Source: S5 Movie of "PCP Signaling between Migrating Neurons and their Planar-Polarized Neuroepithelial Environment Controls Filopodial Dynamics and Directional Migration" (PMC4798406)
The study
The authors ask how core PCP components, including the transmembrane proteins Vangl2 and Fzd3a, act in facial branchiomotor neurons (FBMNs) and in the surrounding cells. They transplant cells between embryos of different genotypes and film the protrusions of single neurons in living embryos.

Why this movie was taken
It is one of a set of donor-host combinations. Here a vangl2 mutant FBMN, from a donor carrying Tg(isl1:mTFP), sits in a wild-type host, so the neuron lacks Vangl2 function while the host cells have it. The single greyscale channel is taken to be membrane-localised teal fluorescent protein, which outlines the neuron. Single panel, spinning-disc confocal, embryos about 24-30 hours post-fertilization; z-stacks at 1 µm steps every 30 s for 15 min (30 frames). The paper defines filopodia as long thin protrusions under 0.2 µm wide and over 0.75 µm long. No clock or scale bar is seen in the frames supplied; orientation is not stated for the movie.

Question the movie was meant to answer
How do the filopodia of a vangl2 mutant neuron behave over time (number, position, length, persistence) when the surrounding host is wild type?

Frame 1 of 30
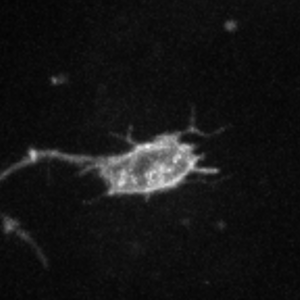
A single facial branchiomotor neuron lacking functional Vangl2 sits among wild-type hindbrain cells, which are present all around it but carry no label. These neurons are born in rhombomere 4 and normally migrate caudally to rhombomeres 6 and 7, trailing an axon. Their actin-based filopodia probably sample neighbouring cells for directional cues, and migration depends on PCP proteins, including Vangl2 and Fzd3a, in both the neurons and their surroundings. With the host intact, the chimera asks what the neuron's own Vangl2 contributes to filopodial number, placement and persistence.

The neuron is already elongated and actively protrusive. Membrane mTFP outlines the soma, marks internal puncta that are probably Golgi or endosomal membrane, and leaves a dimmer zone that is probably the nucleus. One pole tapers into a long process bearing a bright swelling, most likely the axon. The opposite pole carries a straight, stout protrusion, a fainter thin one and a long branched one at its shoulder. Another branched filopodium rises from the flank, and short spikes occur elsewhere, so protrusions favour the end away from the axon without being confined to it. That end is probably the leading one, but one frame cannot show migration or filopodial lifetime. A separate labelled process nearby probably belongs to another donor neuron.

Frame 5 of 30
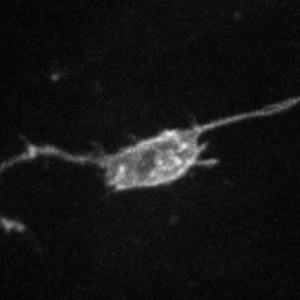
The vangl2 mutant neuron has committed much of its protrusive activity to one long process at the pole opposite the axon, supporting that pole as the probable leading end. Several filopodia first crowd that end, including the shoulder where the branched one stood. A broad, streaked process then shoots out from the shoulder and reaches nearly a soma length within about a minute, narrowing into a shaft with a wider, double-edged distal part before its tip leaves the field. Its breadth suggests more than a single filopodium, probably rapid actin assembly, perhaps from merging filopodia. Wild-type neurons of this type usually migrate without a prominent leading process (PMC2857861), so calling it a leading process here describes its position, not a proven role.

Other filopodia differ in persistence: the stout one holds its length for the whole 2 min, while the branched flank filopodium nearly withdraws and the shoulder branch shrinks to a short spike at the new process's base. The soma does not clearly advance, so extension is not yet coupled to translocation. In this neuron, loss of Vangl2 function does not prevent long, polarised outgrowth.

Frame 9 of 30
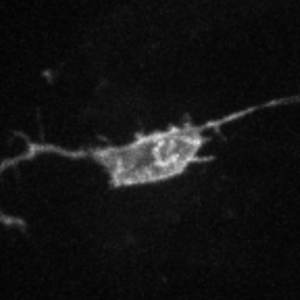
The neuron now maintains its leading process while short-lived filopodia turn over around it, so outgrowth has shifted from rapid extension to maintenance. The process stays anchored at the same shoulder, but its double-edged distal part slims, probably as membrane and actin redistribute, and a small side filopodium appears near its base. The stout filopodium has now lasted about 4 min, perhaps stabilised by bundled actin or adhesion to a host cell. By contrast, a filopodium at the rear corner appears and withdraws within about a minute, and several short spikes form along the flank.

At the axonal swelling a short spike lengthens and curls while a thin, straight filopodium rises from the axon beside it, so protrusion without Vangl2 function is not limited to the leading end. Internal membrane, probably Golgi or endosomal, rearranges from scattered puncta through a bright clump into a ring-like cluster on the leading side of the soma, which still does not advance. The separate process noted earlier loses its faint tail but stays about half a soma length from this axon where both leave the field, so nothing visible links the two.

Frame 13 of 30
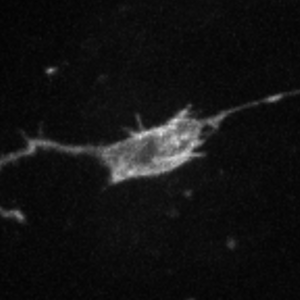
The vangl2 mutant neuron keeps its leading process but starts new protrusions beside it, so stabilising one process has not silenced the rest of its membrane. At the shoulder next to that process, a thin filopodium gives way to a thicker stub with fine tips that broadens by the end, probably as actin bundles gather at its base. Mid-flank, two filopodia emerge within about a minute; one persists while the other shortens. At the leading process's base, fine side branches rearrange into a small web, and a swelling appears farther along the shaft, perhaps membrane or cargo moving outward.

The stout filopodium has lasted about 6 min but is now clearly shorter, so persistence need not mean fixed length. The axonal swelling's curled filopodium also retracts to a short spike. The internal ring breaks into puncta, then a finer meshwork, still on the leading side of the probable nucleus, so the ring was transient. The soma still shows no clear advance.

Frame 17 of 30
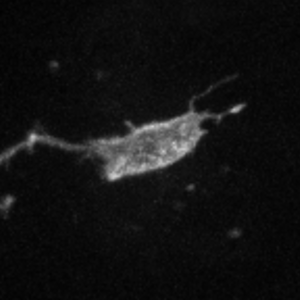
The vangl2 mutant neuron is switching its long-range outgrowth from one protrusion to another at the same end. The leading process retracts by at least half a soma length, almost all of it in the first 90 s, to under half its previously visible length. Its swelling comes back with it and ends up near the tip, so the earlier suggestion of outward-moving cargo now looks doubtful; membrane gathering during withdrawal is likelier. Actin disassembly, lost host adhesion or contractile pull could each explain this.

Meanwhile, the neighbouring shoulder stub resolves from several short branches into one long, thin filopodium, which lengthens at every 30-s step and is just over half a soma length and still growing by the end. It may reuse actin or membrane freed by retraction, but the timing alone cannot prove it.

The stout filopodium withdraws fully after about 7.5 min, and the flank filopodium collapses before a shorter one returns nearby. The soma still does not advance, so this mutant neuron keeps exploring the leading end without converting its protrusions into movement.

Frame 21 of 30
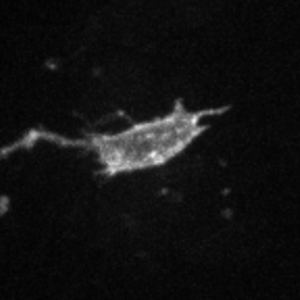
The vangl2 mutant neuron fails to sustain its new outgrowth at the shoulder, so the switch proposed earlier was short-lived. The long shoulder filopodium loses about a third of its length within 30 s, holds a reduced and fading shaft for about a minute, then collapses within another 30 s to a broad-based, fork-tipped stub. Its tip may have lost host contact while actin disassembled, with the remaining base able to start another protrusion. The leading process goes on shortening, but slowly, by about a fifth over 2 min. Its terminal swelling flattens into a tapered shaft only in the last 30 s, probably as gathered membrane spreads or returns to the soma.

Meanwhile a short spike emerges at the opposite leading corner, the flank filopodium lengthens and arches back toward the axon base, and fine filopodia appear at the rear corner, so exploration is again spread around the soma. Internal membrane clusters also brighten transiently behind the probable nucleus, so they are not confined to its leading side. The soma still does not advance. This neuron alone cannot show whether missing Vangl2 causes the short filopodial persistence.

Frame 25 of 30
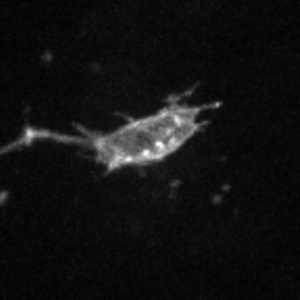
The vangl2 mutant neuron restarts outgrowth from the shoulder stub, supporting the idea that a collapsed filopodium can leave a base ready for reuse. The forked stub tilts toward the leading end, extends a filopodium over about 90 s, then kinks and shortens slightly while its base broadens and branches. Renewed actin polymerisation probably drives this, perhaps using a retained actin scaffold.

Meanwhile, the leading process shortens gradually and ends in a small bright tip, probably gathered membrane. A spike at the opposite leading corner briefly appears to meet it, forming a loop, then pulls back within 30 s; projection could mimic contact. Elsewhere the arched flank filopodium shrinks, a straight one extends near the axon base, and the axonal swelling sends out a filopodium that soon fades. Internal membrane gathers into larger bright puncta, mainly between nucleus and leading end. The soma still makes no clear advance, so filopodial renewal remains uncoupled from translocation.

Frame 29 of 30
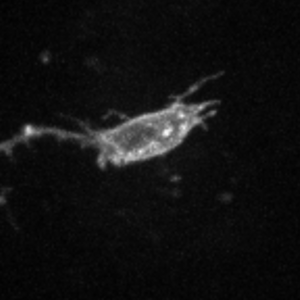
The vangl2 mutant neuron regrows its shoulder filopodium from the retained base, strengthening the idea that collapse leaves a site ready for reuse. The filopodium first shortens onto a swollen base, then kinks upright, straightens and doubles in length to about half a soma length within about 90 s. A mid-shaft swelling could be gathered membrane or a branch point, while renewed actin assembly probably drives the growth.

The leading process holds its length but loses its bright tip. The spike at the opposite leading corner lengthens beside it and later gains a side branch, so three protrusions now share the leading end. Exploration also continues elsewhere: the straight filopodium at the axon base persists and lengthens to over a third of a soma length, the flank filopodium arches toward it, then partly withdraws, and fine spikes appear along the axon. Large internal puncta disperse into a finer meshwork, leaving a few clusters on the leading side of the nucleus.

After about 14 min the soma has not clearly advanced. This neuron makes long, leading-biased filopodia without Vangl2 function, but whether their number or persistence is abnormal requires comparison with wild-type neurons.

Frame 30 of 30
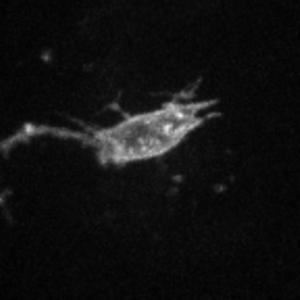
The vangl2 mutant neuron is already pulling back its regrown shoulder filopodium, so renewal from the retained base has again failed to give lasting outgrowth. The filopodium loses about a third of its length in 30 s, while its mid-shaft swelling broadens closer to the soma, probably as membrane gathers during actin disassembly or withdrawal. A short spur at its base also extends into a faint filopodium pointing back toward the axon.

The flank filopodium changes from an arch to a short stalk with a swollen node and two fine branches, perhaps where actin bundles splay apart. The leading process and the corner spike beside it keep their lengths, although the spike loses its side branch, and the long filopodium at the axon base persists.

The soma shows no clear advance by the end. In this neuron, filopodia still form without Vangl2 function and the longest favour the leading end. Their lengths change within a minute or two, yet several sites, including the flank, the corner and the axon base, have stayed protrusive for minutes; attributing either feature to missing Vangl2 requires the other donor-host combinations.

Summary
Facial branchiomotor neurons probably use actin-based filopodia to sample neighbouring cells, and their caudal migration depends on PCP proteins in both neuron and surroundings. Here a vangl2 mutant neuron in a wild-type host stays protrusive for 14.5 min. By 2 min it extends a thick process, nearly a soma length in about a minute, from the pole opposite its axon. It maintains this process while thinner filopodia turn over, then retracts it by at least half a soma length between 6 and 8 min and lets it shorten slowly afterwards. A neighbouring shoulder filopodium extends by 8 min, collapses to a stub by 10 min, regrows by 12 and 14 min, and is shortening again at 14.5 min. One stout filopodium lasts about 7.5 min. Flank, rear and axonal filopodia also appear. The distance from soma to axonal swelling varies by less than a tenth of a soma length, and most of the cell's shift is shared by the axon and a nearby particle, so it is probably drift and there is no clear translocation. The soma does become somewhat longer and slimmer.

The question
The movie answers the question partly. Without Vangl2 function, this neuron makes several protrusions at a time. The longest favour the end away from the axon (frames 1, 9, 17, 29), but others arise on the flank, rear and axon (frames 9, 21, 25, 30). Length ranges from short spikes to just over half a soma length, excluding the thicker leading process. Persistence is mixed: many filopodia change length within 30 s to 2 min, while the stout one lasts about 7.5 min (frames 1–16), a flank site stays protrusive for at least 6.5 min (frames 17–30) and an axon-base filopodium for at least 3 min (frames 24–30). With no scale bar, and filopodia thinner than optics resolve, the paper's size criteria cannot be applied. In the paper's movie of a wild-type neuron in a wild-type host, short filopodia also come and go but none approaches a soma length; one cell of each kind cannot show whether Vangl2 loss alters any of this.

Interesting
1. The shoulder filopodium repeatedly collapses and regrows from a retained stub (frames 17–30). The base may keep an actin-nucleating scaffold. I am fairly sure of the regrowth, but not of the scaffold. Filming membrane mTFP with an actin reporter and a formin or Ena/VASP marker would test it, in mutant and wild-type donors.

2. The axonal swelling stays at a bend throughout and repeatedly sends out filopodia (frames 4, 9, 23). It could be an adhesion point on a host cell or a nascent branch site. I am confident it persists, but unsure of its function. Labelling host membranes, longer filming and laser cutting beside it would distinguish these.

3. Internal membrane forms a ring on the leading side at frame 9, disperses, then forms large puncta by frame 25. This may be Golgi or endosomal remodelling linked to membrane supply, though changing focus or projection could contribute. My confidence is low; Golgi and Rab markers, compared with protrusion timing, would test it.

